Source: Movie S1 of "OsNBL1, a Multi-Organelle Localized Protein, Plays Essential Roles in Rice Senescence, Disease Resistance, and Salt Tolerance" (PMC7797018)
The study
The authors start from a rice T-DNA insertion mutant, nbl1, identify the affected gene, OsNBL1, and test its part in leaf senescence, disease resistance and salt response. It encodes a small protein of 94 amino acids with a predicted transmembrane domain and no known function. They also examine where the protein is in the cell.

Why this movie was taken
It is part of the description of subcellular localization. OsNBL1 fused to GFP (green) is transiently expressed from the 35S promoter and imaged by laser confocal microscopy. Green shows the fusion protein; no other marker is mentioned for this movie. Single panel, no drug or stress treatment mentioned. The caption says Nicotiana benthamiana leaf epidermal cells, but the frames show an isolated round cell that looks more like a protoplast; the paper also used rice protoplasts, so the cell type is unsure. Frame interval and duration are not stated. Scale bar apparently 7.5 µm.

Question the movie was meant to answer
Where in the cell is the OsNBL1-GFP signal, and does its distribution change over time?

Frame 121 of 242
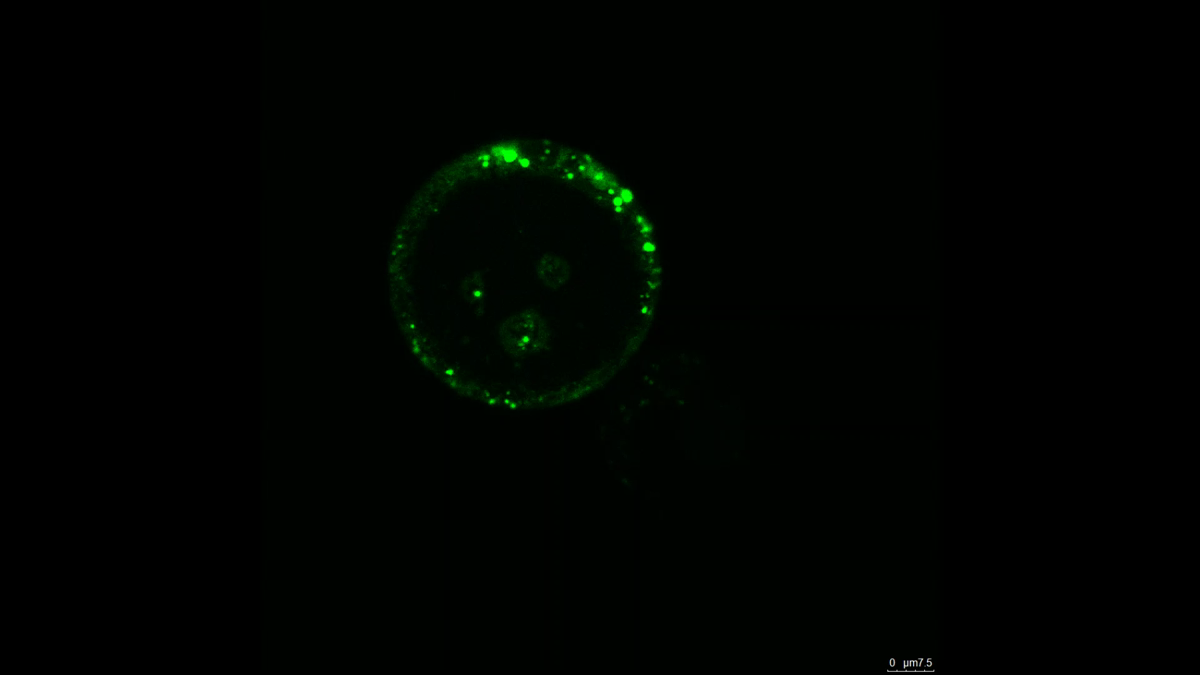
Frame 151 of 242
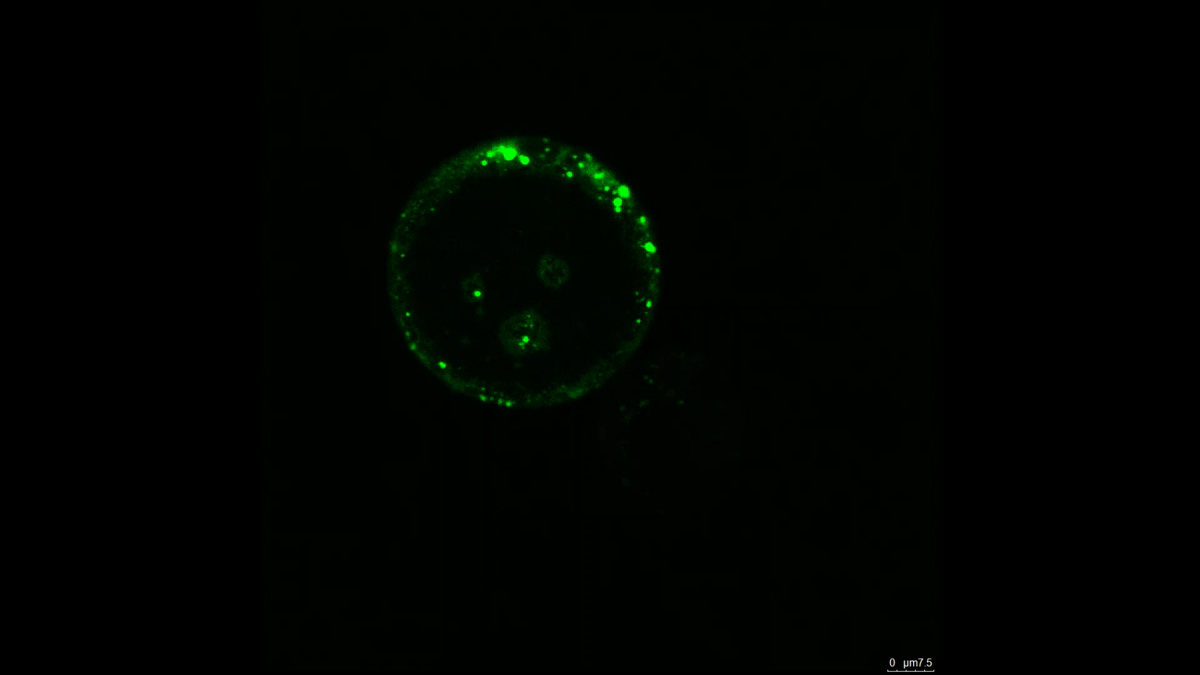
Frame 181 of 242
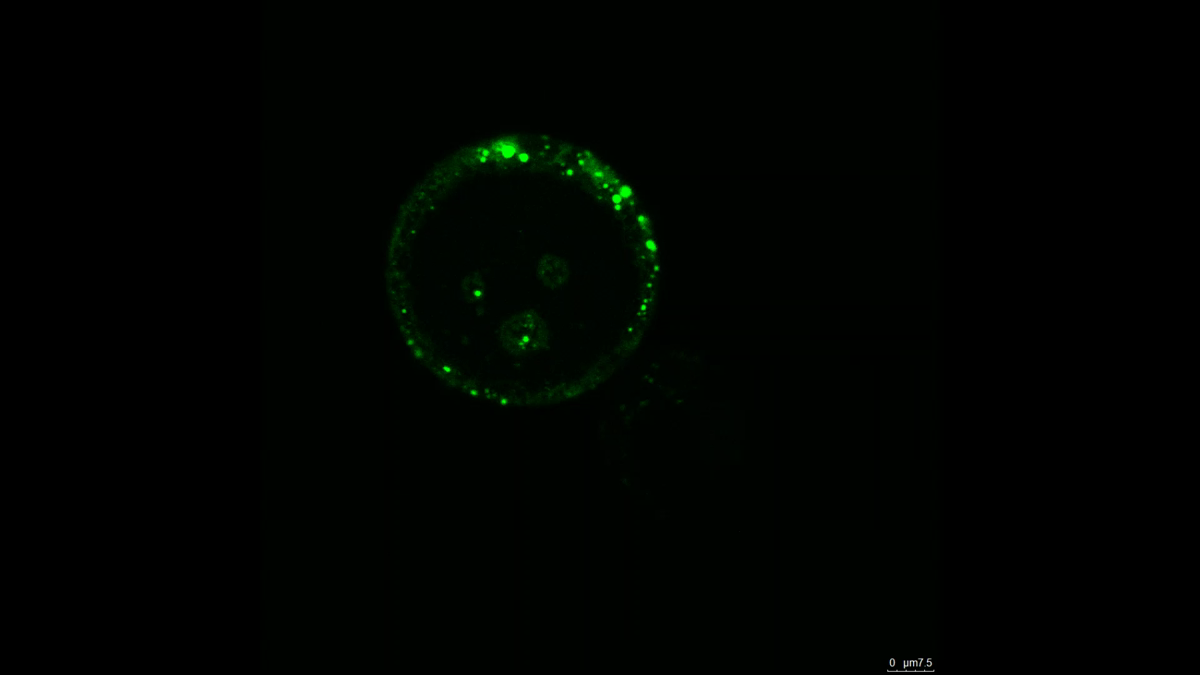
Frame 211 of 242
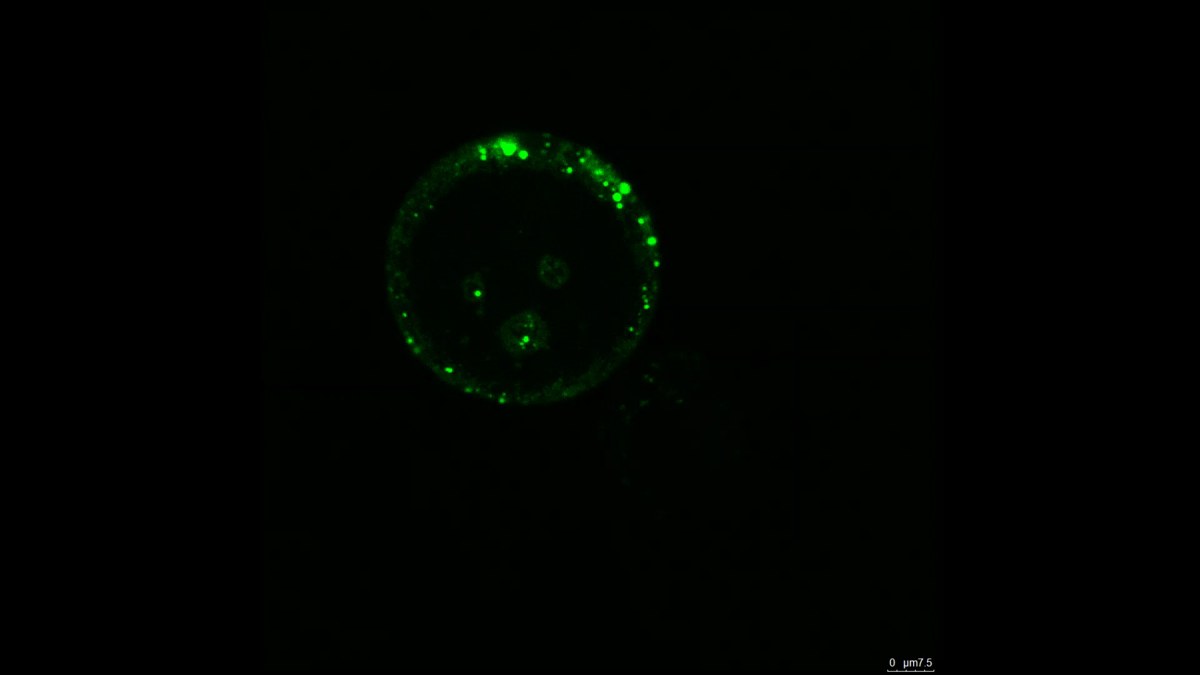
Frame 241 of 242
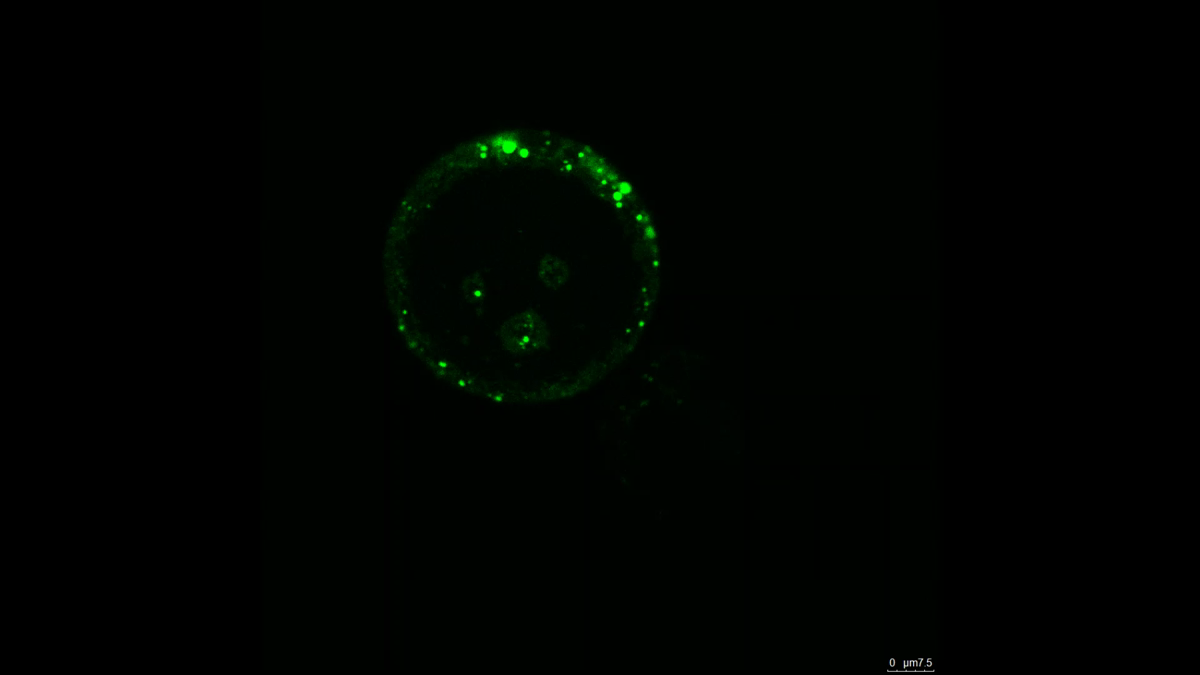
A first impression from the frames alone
Two large bodies turn diffuse at nearly the same cortical site. Seen: between about 103 and 117 a large compact body becomes a dim, irregular patch and is no longer distinct by about 145–151. Between about 227 and 241 another large body becomes diffuse within about 1 µm of that position. Both had moved along the arc toward the main cluster first, while nearby bodies stayed sharp. The notes explain each alone as defocusing. Inference: recurrence at one site suggests a fixed feature there, such as a track leading out of plane, a curved surface, or a place where bodies disperse, fragment or unload into a membrane. Defocus remains the simplest reading.

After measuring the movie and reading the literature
Two bright blobs fade; no shared site shown
In one plant cell two bright bodies blur and dim near its edge, but after correcting for cell drift the two places lie about 1.4-2.8 micrometres apart and bright bodies had earlier sat sharply in both, so drifting out of the imaged layer is the likeliest, though untested, reason.

What could not be tested comes first. There is one cell, one movie, one plane and two fades. Without a z-stack the fate of each body is inferred, and the Fig. S8 picture could not be opened.

Both fades are real, 2 of 2. The file has 242 frames but only 25 different images. Body 1 dims over source images 11-14, core 253 to 206; body 2 over the last three, 253 to 182. Bright bodies near by stay saturated, so the whole image did not lose focus. Both had moved up the arc first.

The shared cortical site is not supported. Raw positions are about 0.7 um apart. However, the outline shifts 14 px while interior bodies move about one. Registered to two cortical landmarks, the sites are 1.4-2.4 and 1.8-2.8 um apart; the smallest value is about one body width. Registered on the near cluster, body 1 had earlier stood sharp at body 2's later site for six source images, and a doublet had stood at body 1's later site for three. The far landmark shows this less clearly. An obligatory dissolving site is thus unlikely. On a lane of 6-12 um, chance alone puts two stops within 1.4 um in 22-41% of cases.

Where the light goes is less certain. Sector light falls in both fades for all edges tried, by 24-30% for body 1 at image 15 and 10-11% for body 2. In the same windows 0 of 36 and 1 of 36 control sectors fall as much. Simulated spreading in the plane would keep or raise it. Interior bodies lose at most 11% over the movie, so bleaching is too small.

Several measurements go the other way. Body 1's surround brightens from 38 to 51, as spreading would predict, though a neighbour approaches at that time. Body 2's light is level over its last step. Falls of this size occur in 2-8% of control windows overall, and an earlier 19% rise in the same sector weakens the conservation control. So body 2 fits leaving the plane; body 1 may also have spread or merged in part.

The paper reports moving puncta only. Loss of puncta from the focal plane is a known limit; membrane shedding at cortical microtubules is known for Golgi. The fading is probably ordinary, and the shared site is largely a drift effect.

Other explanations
1) Fixed place that disperses or unloads bodies. About 5%. For: raw distance 0.7 um; body 1's ring. Against: registered 1.4-2.8 um; sharp bodies earlier in both sites; sector loss.

2) Structure leading both bodies out of the plane at one broad stretch. About 8%. For: same direction, single file. Against: chance. Two random stops on a 6-, 9- or 12-um lane fall within 1.4 um in 41, 29 or 22% of cases (lane length assumed). Overlaps with the best explanation.

3) Body 1 partly dispersed in the plane, broke up, or joined the small body at 25 deg, with body 2 simply leaving the plane. About 15%. For: the two converge with a bridge of signal at u12-u15 and the peak-follower ends on the neighbour; ring rise. Against: the neighbour's 7-px sum gains only about 2-4k while the sector loses 12.7k.

4) Bleaching alone. About 2%: interior bodies lose 6-11% over the whole movie.

5) Compression or repeated frames: rejected, fades run over 3-4 separate source images.

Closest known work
PMC7322076 (passages opened), nearest for the explanation: mobile ER exit sites in Arabidopsis; states that they 'move away from the focal plane'. Same: puncta lost from the plane. Differs: 300-500 nm, markers, near-surface imaging.

PMC10656550 (passages opened), nearest for the proposed mechanism: Golgi membrane patches anchor at cortical microtubules, stretch and break. Differs: small compartments shed from a tail, not whole bodies dimming.

PMC7797018 (source, opened): moving puncta only.

PMC5853478 (opened): only a reference-list hit for stop-and-go Golgi movement; that paper was not read.

Left as new: nothing established; only that these two OsNBL1-GFP bodies fade in this movie.

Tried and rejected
Interior bodies as cortical reference: they stay still while the outline moves. First circle fit: wrong centre, residuals to 5 px; replaced in a check. Small integration windows: contaminated by neighbours. Top-cluster registration: far from the site, with a 17-px total shift; kept as a cross-check. First null test included empty sectors, so its percentiles failed; rerun in a check. Correction to the first version: the control over u10-14 was +5%/-1%, not +5%/+1%. Whole-image defocus and bleaching do not explain the fades.

